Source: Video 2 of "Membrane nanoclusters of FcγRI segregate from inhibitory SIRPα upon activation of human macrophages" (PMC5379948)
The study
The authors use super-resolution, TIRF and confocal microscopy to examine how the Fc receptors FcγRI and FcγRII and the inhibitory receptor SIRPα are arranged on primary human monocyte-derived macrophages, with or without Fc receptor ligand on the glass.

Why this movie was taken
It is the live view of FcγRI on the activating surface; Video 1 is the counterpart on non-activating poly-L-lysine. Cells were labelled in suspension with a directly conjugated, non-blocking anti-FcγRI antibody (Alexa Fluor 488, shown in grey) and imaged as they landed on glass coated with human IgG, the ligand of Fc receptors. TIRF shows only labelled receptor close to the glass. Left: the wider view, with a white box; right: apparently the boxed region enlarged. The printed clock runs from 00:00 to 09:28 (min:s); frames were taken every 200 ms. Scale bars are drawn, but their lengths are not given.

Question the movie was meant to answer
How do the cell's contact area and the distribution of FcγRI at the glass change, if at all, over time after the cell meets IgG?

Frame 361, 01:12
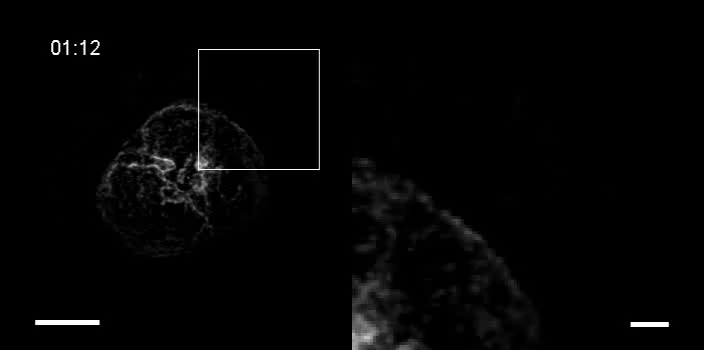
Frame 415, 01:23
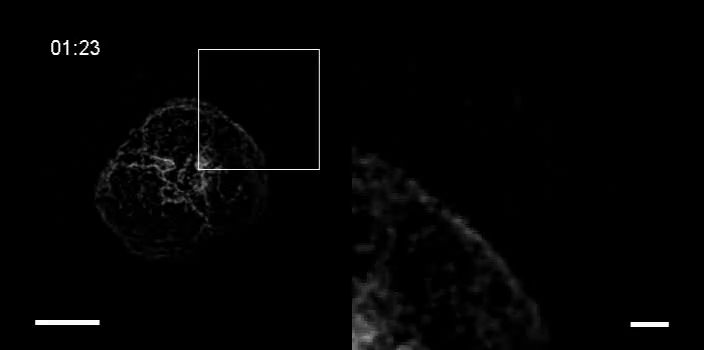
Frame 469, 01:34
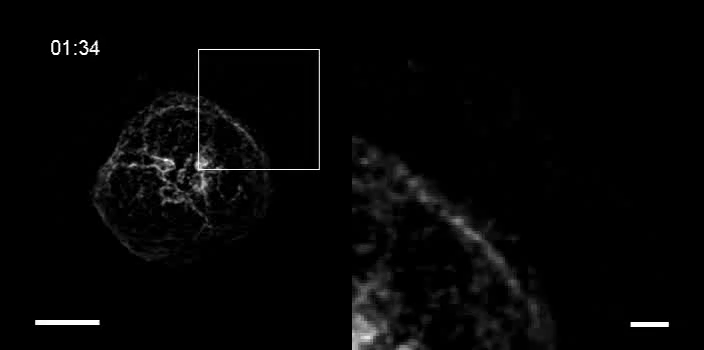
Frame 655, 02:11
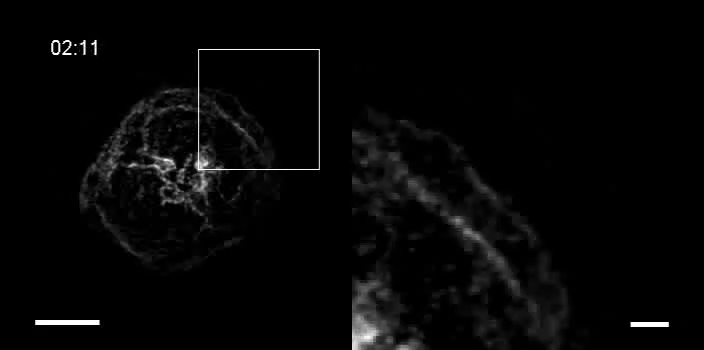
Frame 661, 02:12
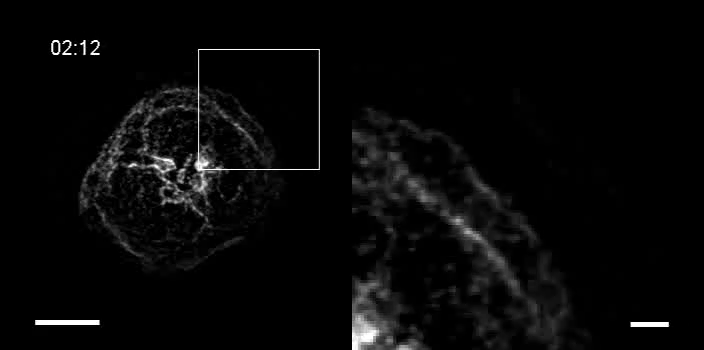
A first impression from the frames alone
Each FcγRI rim sharpens after its front has stalled, then stays behind when membrane passes it. Seen: the first rim brightens in place from about 01:00 to 01:23-01:34 while that edge barely moves. A second front appears beyond it by about 01:53 and sharpens by 02:12-02:26. A third front appears faintly by about 03:15 and becomes a continuous line by 04:03. The older rims do not move. Established elsewhere: IgG fixed to glass cannot be carried inward, whereas IgG in a fluid bilayer can. Inference: a rim is laid down during a pause in protrusion, by receptor capture or fold pinning, so the nested rims record the history of spreading. To my recollection, concentric FcγRI rings in fixed macrophages are a result of the parent study. The less expected part here is the live order: stall, then sharpening, then bypass.

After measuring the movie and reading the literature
Receptor rings form at edge, then stay put
In one human macrophage spreading on antibody-coated glass, lines of Fc receptor brighten at the visible cell edge and stay in place as the cell spreads past them, but these data cannot show that the edge truly pauses first.

Start with what failed. The claim needs the cell edge to slow before each receptor line brightens. The edge is visible only through the receptor itself, so I simulated a front advancing steadily through the final receptor pattern under the movie's own brightness settings. It reproduces the measured edge on the boxed flank: only 0-3 of 12 lanes lag it by more than 0.21 µm at any tested frame. A deliberately stalled simulation is also rarely flagged (at most 6 of 12 lanes), so the data cannot tell the two apart. Around the whole cell, the same simulation matches or exceeds the association between edge plateaus and rims. Apparent pause length does not predict rim brightness, and growth after the front has moved on is common. One result leans towards real pauses: the local link between slow advance and brightness is stronger in the data (0.31-0.35) than in simulation (0.16-0.19).

Display brightness also changes in steps. These explain the dimming at 01:23, the brightening by 01:34 and most sharpening near 02:12.

What is seen, in one cell and three rims: within constant-display periods the lines brighten at a slowly moving labelled margin, with edge speed below 1.6 µm/min in 11 of 12, 9 of 10 and 12 of 12 lanes for rims 1-3. Rim 3 grows over a minute while the edge moves 0.12-0.34 µm/min in 7 lanes. Once formed, rims shift by no more than about 3 pixels of 0.053 µm. Bypass of rim 1 is real but uncertain by about 14 s, because the display jumps there.

Cause is untested. Ligand capture would fit, and folding is unlikely to dominate: in the fixed cell of Video 3, receptor varies strongly across rings and membrane dye barely, though the two correlate weakly. Fixed ligand may explain why lines stay, but is not required to make them, since the paper finds rings on mobile IgG. No second live IgG cell exists; the live cell without IgG lacks nested rims.

The paper already says FcγRI rings periodically assemble at the leading edge until spreading stops, and likens them to teeth of a zipper. Figures 5-10, S3 and S4 show rings and what disrupts them, but no timing. In the nearest other paper, Lin et al., clusters on mobile IgG leave the edge and move inward. What remains new is small: the lines hold position for minutes in this cell. A membrane dye and an actin reporter at fixed contrast would test the pause.

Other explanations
1. Smooth front plus banded receptor: the front advances steadily, and dim gaps make the visible edge look stalled. Probability about 0.45. For: reproduces boxed-lane edge positions and whole-cell plateaus. Against: local dwell-brightness correlation is higher in the data (0.31-0.35) than in simulation (0.16-0.19); this is the only surviving evidence for real pauses, and the fill time in that simulation was assumed.
2. Real pause followed by enrichment: about 0.3, as above.
3. Fold or height effect in TIRF: about 0.12. Untestable in the live cell; Video 3 argues against folding as the main cause.
4. Display gain as the whole cause: about 0.03; growth persists in constant windows.
5. Antibody cross-linking or shed label: about 0.05; rings also occur in cells stained after fixation (Fig. 5).

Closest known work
PMC5379948 (source, opened): same cell, reports periodic assembly of rings at the leading edge. Left as new: only that lines hold position over minutes, and their slow growth at the margin, in this one cell.
PMC4789268 (Lin et al. 2016, passages opened), nearest other paper: live TIRF on mobile IgG; clusters form at the advancing edge, continue to cluster, then at maximal extension detach and move to the centre. Same: assembly at the edge. Differs: mobile ligand, mouse cells, inward movement.
PMC6425032 (passages opened): phagocytic adhesions and edge speed; no FcγRI rings in those passages.
PMC13142426 (preprint, passages opened): podosome-like teeth behind the edge.
PMC8585483, PMC3206032: abstracts only.

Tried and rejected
Smooth-front test in boxed lanes: first version contained an array-shape bug that made the simulation predict the far crest, giving a false 12 of 12 lag; discarded. Corrected version with a stalled-front positive control: no separation, low power. Whole-cell plateau matching: simulation equals or exceeds data. Dwell-time correlation: beats shuffling, only partly beats simulation. "Longer pause, brighter rim": rejected (Spearman 0.09). Rim growth ending at departure: only 22% of rim samples reach 90% before the front is 0.6-1.2 µm ahead, similar to troughs at 24%, so whole-cell data do not support growth stopping at bypass. Lane summaries of bypass in a check: unreliable, several lanes invalid. Drift registration not completed.

